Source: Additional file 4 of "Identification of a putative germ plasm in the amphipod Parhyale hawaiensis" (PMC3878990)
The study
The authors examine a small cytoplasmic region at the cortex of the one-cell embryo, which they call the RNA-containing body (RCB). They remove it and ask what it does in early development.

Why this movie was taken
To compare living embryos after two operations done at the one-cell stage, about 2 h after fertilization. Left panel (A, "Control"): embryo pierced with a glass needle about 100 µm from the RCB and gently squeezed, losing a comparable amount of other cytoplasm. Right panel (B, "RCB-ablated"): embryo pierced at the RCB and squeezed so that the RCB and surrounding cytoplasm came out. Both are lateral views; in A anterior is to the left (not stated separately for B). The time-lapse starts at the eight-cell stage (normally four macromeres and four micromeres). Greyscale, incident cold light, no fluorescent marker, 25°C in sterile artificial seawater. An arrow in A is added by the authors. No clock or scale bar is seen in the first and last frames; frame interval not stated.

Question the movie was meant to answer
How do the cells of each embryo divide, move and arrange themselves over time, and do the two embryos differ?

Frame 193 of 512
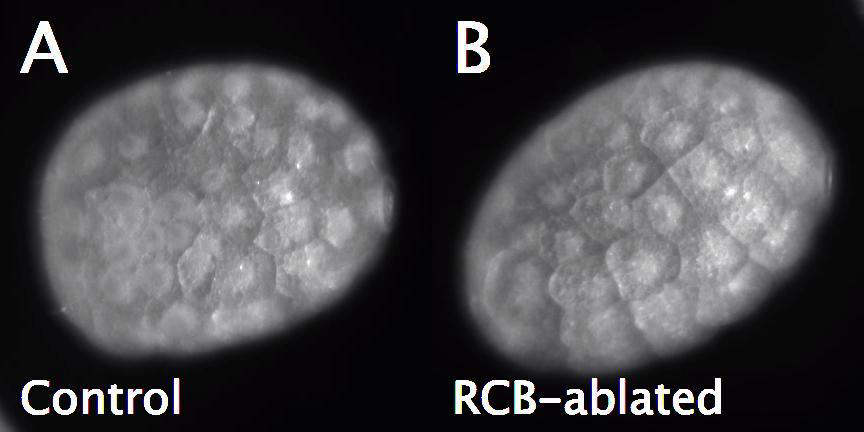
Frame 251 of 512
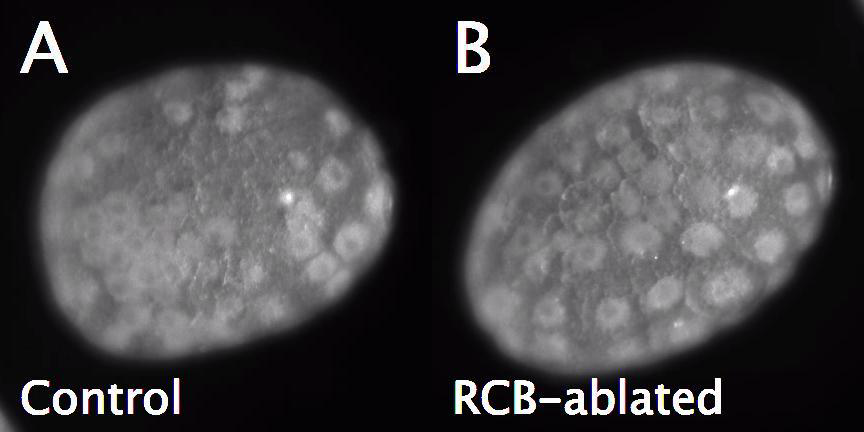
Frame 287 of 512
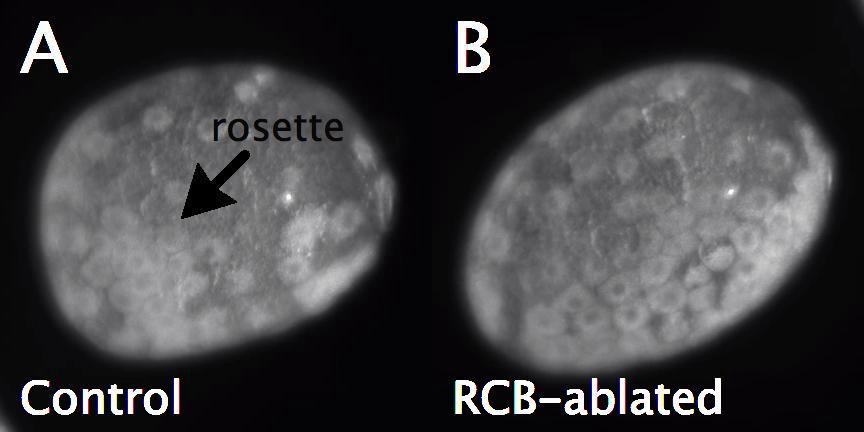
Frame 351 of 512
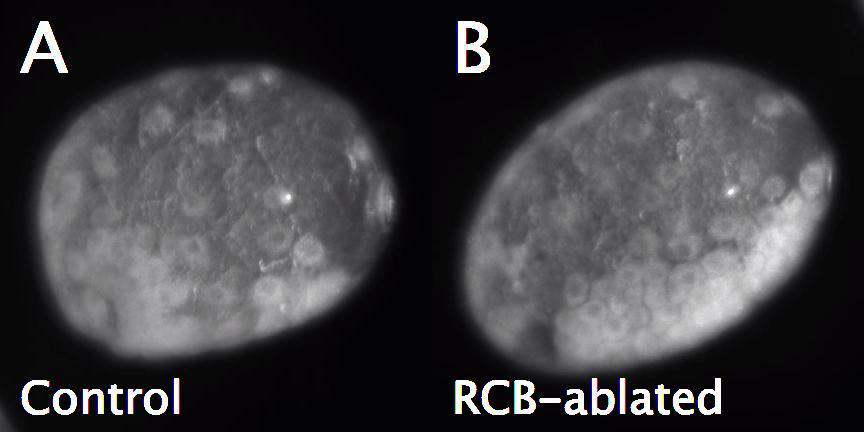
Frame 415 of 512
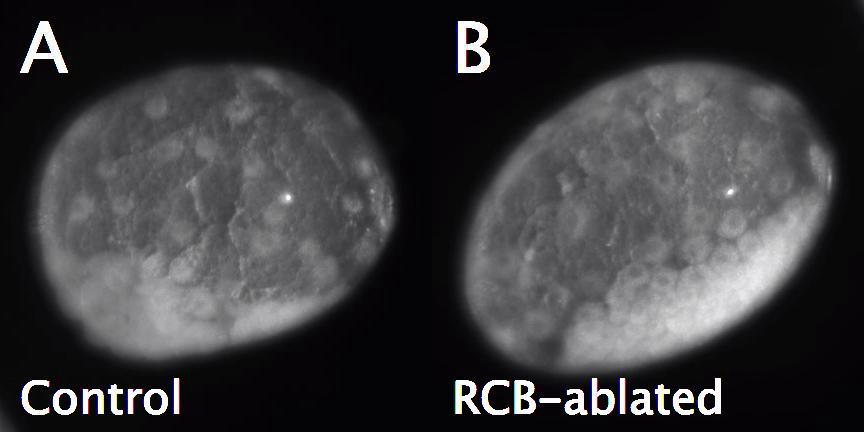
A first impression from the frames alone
The ablated embryo starts gathering late but overtakes the control in packing. Seen: at frames 234-251 the ablated cells are still scattered islands, while the control already has an anterior patch (about frame 193). By frames 307-351 the ablated cells form a continuous dense sheet, whereas the control still has separate groups until about frame 447. A simple delay would predict later packing. Inference: RCB-containing cytoplasm, or the lineages it specifies, may normally hold aggregation back or split it into separate domains. Without it, more cells could follow one default convergence programme. The different faces on view could also produce this.

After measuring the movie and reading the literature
Operated embryo forms one cell sheet sooner
In the single filmed pair of amphipod embryos, the one that lost its special egg cytoplasm began gathering its cells slightly later but joined them into one visible sheet earlier, while the control still had two groups to bring together; the cause was not tested.

This rests on one control and one operated embryo, each seen from one side. Replication, lineage and whole-surface density could not be tested.

Before gastrulation, Parhyale cells gather into a germ disc. Normally a cluster, the rosette, forms first and the disc ends at the anterior. The paper removes a patch of egg cytoplasm (the RCB) and reports no rosette and a disc that stays central. The first reader saw the operated embryo start late yet overtake the control in packing.

The late start is there: 6-18 frames at four of four brightness thresholds. Earlier joining is there too: the operated embryo becomes one main group at about frame 280-328, the control at about 337-430, depending on threshold. The reader's frame 447 is a late end of that range.

Overtaking in packing is not shown. At half-rise the operated embryo is still behind at three of four thresholds. In hand-placed regions the control's first filling is over by 288-315 and the operated embryo's by 318-330. The operated embryo leads only when the control's second phase is counted: it reaches 90% of the final area 36-87 frames earlier. Two of its three regions do become brighter against yolk, which could be density, thickness or an edge-on view. Automatic spacing failed; by eye the control patch was the tighter at 251, and it could not be resolved at 307.

The likeliest account is that the control has an extra step. Its two groups must meet, and the posterior one moves forward: edge 0.74 to 0.53 of the axis, centroid 0.60 to 0.31. The operated sheet shifts far less, centroid 0.61 to 0.54. Without rosette and forward shift, both reported losses, one early sheet is expected. This cause is inferred. I had also blamed the late start on comparing unlike cells, but the control's posterior group starts earlier too, so I withdraw that; the small delay stays unexplained. Early division rounds run on nearly the same schedule, so a general slowing of division is unlikely.

The view is the strongest rival: the embryos are tilted differently and part of each disc is hidden. Against it, Fig 4D shows one central disc in another operated embryo, but no other movie reaches this stage.

Fig 5A,B already prints the contrast at stage 7, two groups against one band; Figs 1-3 do not cover this stage. The passages read do not time it. The nearest other opened paper, PMC3572164, reports multiple clusters after a morpholino. What is left is a timing detail from one pair. Tracking several embryos over the whole surface, aligned by division round, would test it.

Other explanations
1. Different faces on view (about 23% as sole cause; probable contributor). For: long axes differ by about 15 degrees in the image, frame 1 shows different cells, B's orientation is not stated, part of each disc is hidden, and the brighter ablated band may be edge-on. Against: Fig 5A,B presents the same contrast as the phenotype and Fig 4D shows one central disc of nuclei. Needs whole-surface imaging; not possible here.
2. RCB cytoplasm, or lineages it specifies, actively delays or splits aggregation (about 7%). For: earlier joining at 4 of 4 thresholds, brighter mid and right regions. Against: ablated embryo starts later, is behind at half-rise at 3 of 4 thresholds, no region fills sooner; n=1.
3. Ablated embryo uniformly slow or fast (about 5%). Early motion peaks match (16/18, 52/54, 95/96, 145/140) and the finish shifts opposite to the start. A modest delay in starting to condense is real in this pair and unexplained.
4. Brightness or label artefact: distorted the first curves, but the order holds after masking and by eye.

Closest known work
PMC3878990 (source, opened): same experiment and phenotype; what is left is only the order of start and joining, in one pair.
PMC3572164 (opened, matching passages only): a morpholino in Parhyale gave abnormal germ-disc condensation with multiple cell clusters. Same stage and process, different perturbation, opposite outcome, no timing.
The classical lineage, staging and g-ablation papers cited by the source (20, 35, 36, 37) were not opened; the source says that after g ablation a rosette still forms. Eight searches found no timed comparison of disc formation after cytoplasm removal.

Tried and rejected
Unmasked bright-area curves, replaced. First masking script failed. Automatic cell-ring spacing marked yolk texture. Limb-arc onsets: ablated minima at 182-192 reflect cleavage-stage brightness, and the control's posterior plateau was taken after that group had left; replaced by regions and axis edges. Dip depth does not separate the embryos after 430. My claim that the late start is a comparison of unlike cells failed its regional test. S3 as replicate: too early.

